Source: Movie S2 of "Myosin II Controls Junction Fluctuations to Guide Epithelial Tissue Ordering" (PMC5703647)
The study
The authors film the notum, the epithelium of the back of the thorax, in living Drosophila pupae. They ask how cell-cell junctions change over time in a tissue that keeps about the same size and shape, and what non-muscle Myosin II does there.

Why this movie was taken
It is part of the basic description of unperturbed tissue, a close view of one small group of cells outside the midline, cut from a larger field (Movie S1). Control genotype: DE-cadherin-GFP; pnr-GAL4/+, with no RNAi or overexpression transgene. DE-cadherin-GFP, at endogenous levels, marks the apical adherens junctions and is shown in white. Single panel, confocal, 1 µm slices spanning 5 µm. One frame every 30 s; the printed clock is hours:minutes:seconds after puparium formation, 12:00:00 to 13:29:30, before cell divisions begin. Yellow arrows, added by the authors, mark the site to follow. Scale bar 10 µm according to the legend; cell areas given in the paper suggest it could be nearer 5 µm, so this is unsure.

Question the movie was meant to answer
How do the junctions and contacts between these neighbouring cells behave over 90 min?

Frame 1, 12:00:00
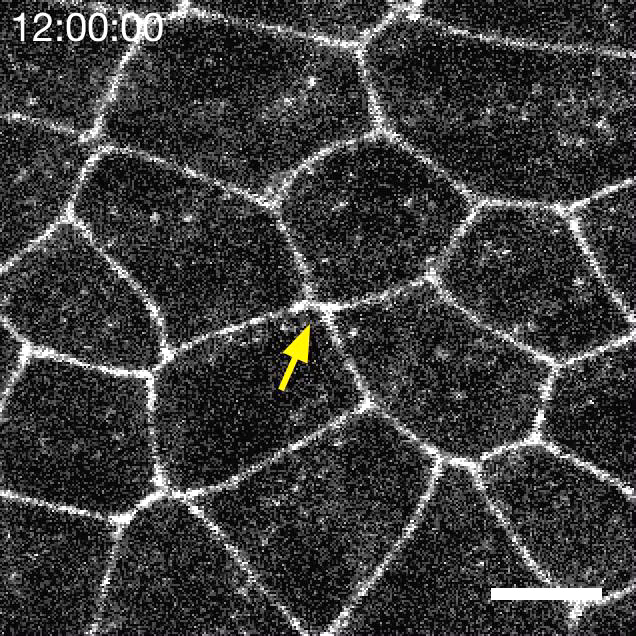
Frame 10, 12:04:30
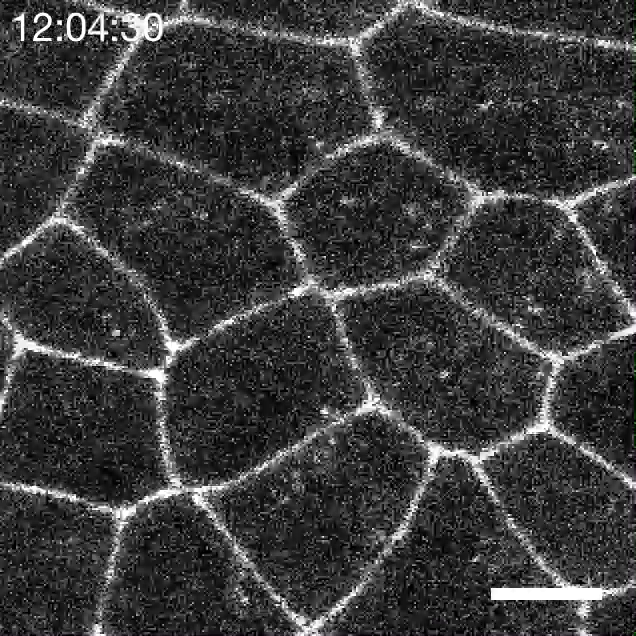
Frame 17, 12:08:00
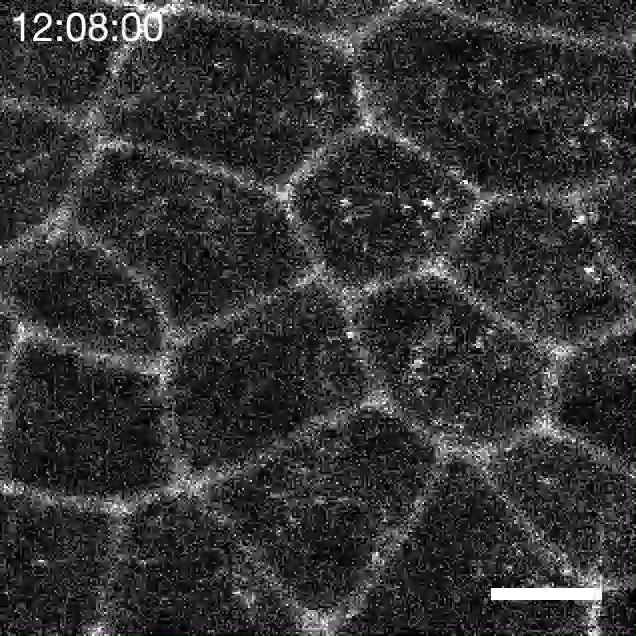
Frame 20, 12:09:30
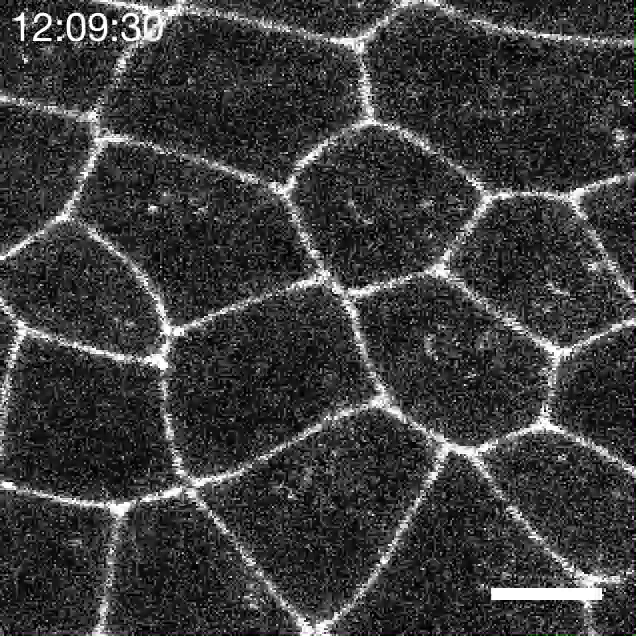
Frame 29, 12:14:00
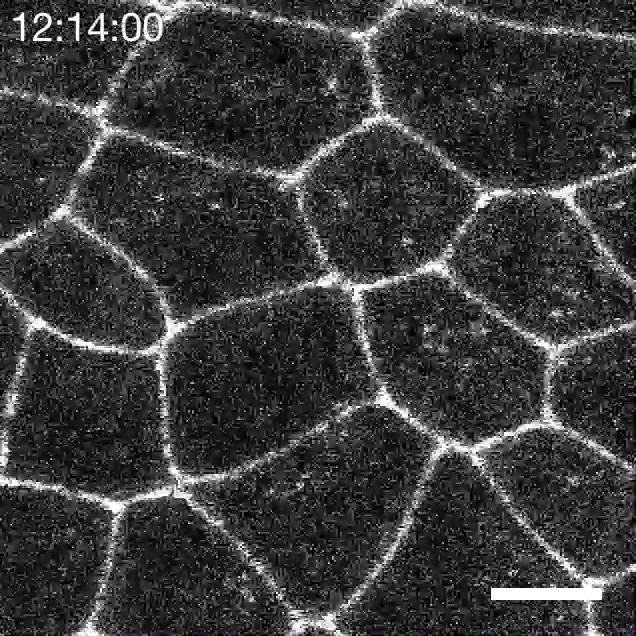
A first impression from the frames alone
One cell loses two neighbours by separate exchanges and visibly gains none. The lower-left cell starts with very short contacts to the upper cell and to the cell left of the lower cell. It loses both, about 40 min apart, and appears to go from seven neighbours to five while its apical outline stays roughly as large. Two independent fluctuations need not hit the same cell in the same sense. In many epithelia larger apical cells tend to have more sides, so a fairly large five-sided cell may be out of topological balance, or one cell may be changing its tension or pressure. This per-cell bookkeeping is missing from the notes.

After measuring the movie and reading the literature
One cell lost two neighbours, as chance allows
In the skin of one fly pupa, 1 of 32 tracked cells dropped from seven neighbours to five in 90 minutes without shrinking, which is about as many such cells as randomly placed neighbour swaps would give, although one short movie could not detect a mild bias.

What cannot be decided comes first. Tension is not imaged, only one pupa is available, and nine lasting exchanges give a weak test: a real bias of single cells toward losing neighbours would have been detected in only 12–57% of simulated fields, depending on its strength. The cause of this cell's change is therefore untested.

What is seen is clear. The dark cell starts with seven neighbours, three of them held by very short contacts, and ends with five. Its contact with the cell above gives way to one between its upper-left and right-hand neighbours, the exchange the authors' arrows mark. Its contact at the lower-left corner gives way to one between the left and lower cells. Both new contacts are plain by eye. It gains nobody and its area rises slightly. The reported 40 min gap is wrong: the lower contact first flips at 11 min, flickers and settles at about 30 min; the upper flips at 28–30 min.

Is it odd for one cell to lose twice? I tracked 32 interior cells in Movie S1, the wider field of the same pupa. One of 32 lost two and gained none; cell 48 gained two and lost none. Nine net exchanges occurred on 129 contacts, 0.070 per contact against the published 0.077. Random placement gives at least one such cell in 69–80% of trials, or 53–66% with the seven exchanges that pass a stricter threshold. The spread over cells is no wider than chance (P = 0.25–0.31).

One measurement is less kind. Only 11 of 32 cells grew, and this one grew more than most. Demanding a double loss together with a rise that large lowers the chance figure to 6–12%. That condition was chosen after seeing the cell, so I count it as a reason for caution and not as evidence of a mechanism. Against a mechanism, side change and area change are unrelated across cells (Spearman 0.20, P = 0.27), and the cell's third short contact grew. Its final size is average for the field, though the largest among the six five-sided cells then.

The paper anticipates the plain reading: no apparent pattern in timing or position, and further exchanges at the edge of this cluster. It counts exchanges per junction and follows side number over time for sensory precursors, but I found no tally for ordinary cells. Simulations elsewhere show one exchange triggering another; these data neither show nor exclude that. What is left as new is a small tally from one animal that looks like chance.

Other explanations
(a) A cell-level tension or pressure change makes C shed sides (about 15%). For: its area rises while sides fall, 6–12% by chance with area rise included. Against: across 32 cells side change and area change are unrelated (Spearman 0.20, P = 0.27), and its third short contact, C–W, grew to about 70 px instead of being lost. Untested: myosin and tension.
(b) One T1 helps the other (about 12%). For: both become final at about 28–31 min. Against: opposite corners, first flips about 17 min apart; and 56% of all pairs of net T1s in the field lie within 37 frames (18.5 min), so this gap is not special.
(c) Segmentation or focus artefact (about 1%). Against: both new contacts are seen by eye and in both movies.
(d) C ends out of topological balance as a large five-sided cell. Not supported: final area 1.00 of the mean, the largest of the six five-sided cells at the end (0.71–1.00) but inside the range of the eleven at the start (0.66–1.14); a four-sided cell is larger (1.07).

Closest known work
PMC5703647 (source, opened; nearest): same tissue and same event; reports T1s without pattern in time or position, area conserved. Left as new: only a per-cell tally for 32 ordinary cells of one pupa.
PMC10284850 (opened): simulated monolayers where one T1 induces others nearby; closest published form of the non-independent reading; no such effect is shown here.
PMC4574473 (opened): all cells and T1s tracked in the pupal wing, a tissue under directed flow; the passages read give no per-cell clustering test.
PMC4451434 (opened): Lewis' law concerns the average area for each side number, so one average-sized five-sided cell is no violation; cucumber epidermis.
PMC11500814, PMC8942949, PMC10156166: abstracts only.

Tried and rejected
Automatic seeding of Movie S1 oversegmented and was replaced by manual seeds; one tracking run wrote no output and was redone. Threshold sweep: at 3–6 px, 9 net T1s and C is the only two-loss, no-gain cell; at 8 px, 7 net T1s and cell 37 joins it. Cell 10's 'gain of two' is withdrawn: one of its two events is a weak flicker (peak 7 px), it vanishes at 8 px and in the end-point tally; cell 48's gain of two stands. Only cells touching the image edge were excluded from the 32, so a few included cells have neighbours cut by the edge. Positive control: area against sides, Spearman 0.49 (P = 0.005) at start, 0.43 (P = 0.014) at end. Areas of W and L in the cropped movie are unreliable, as the segmentation jumps at the image edge. mmc5 (simulation) was not opened.

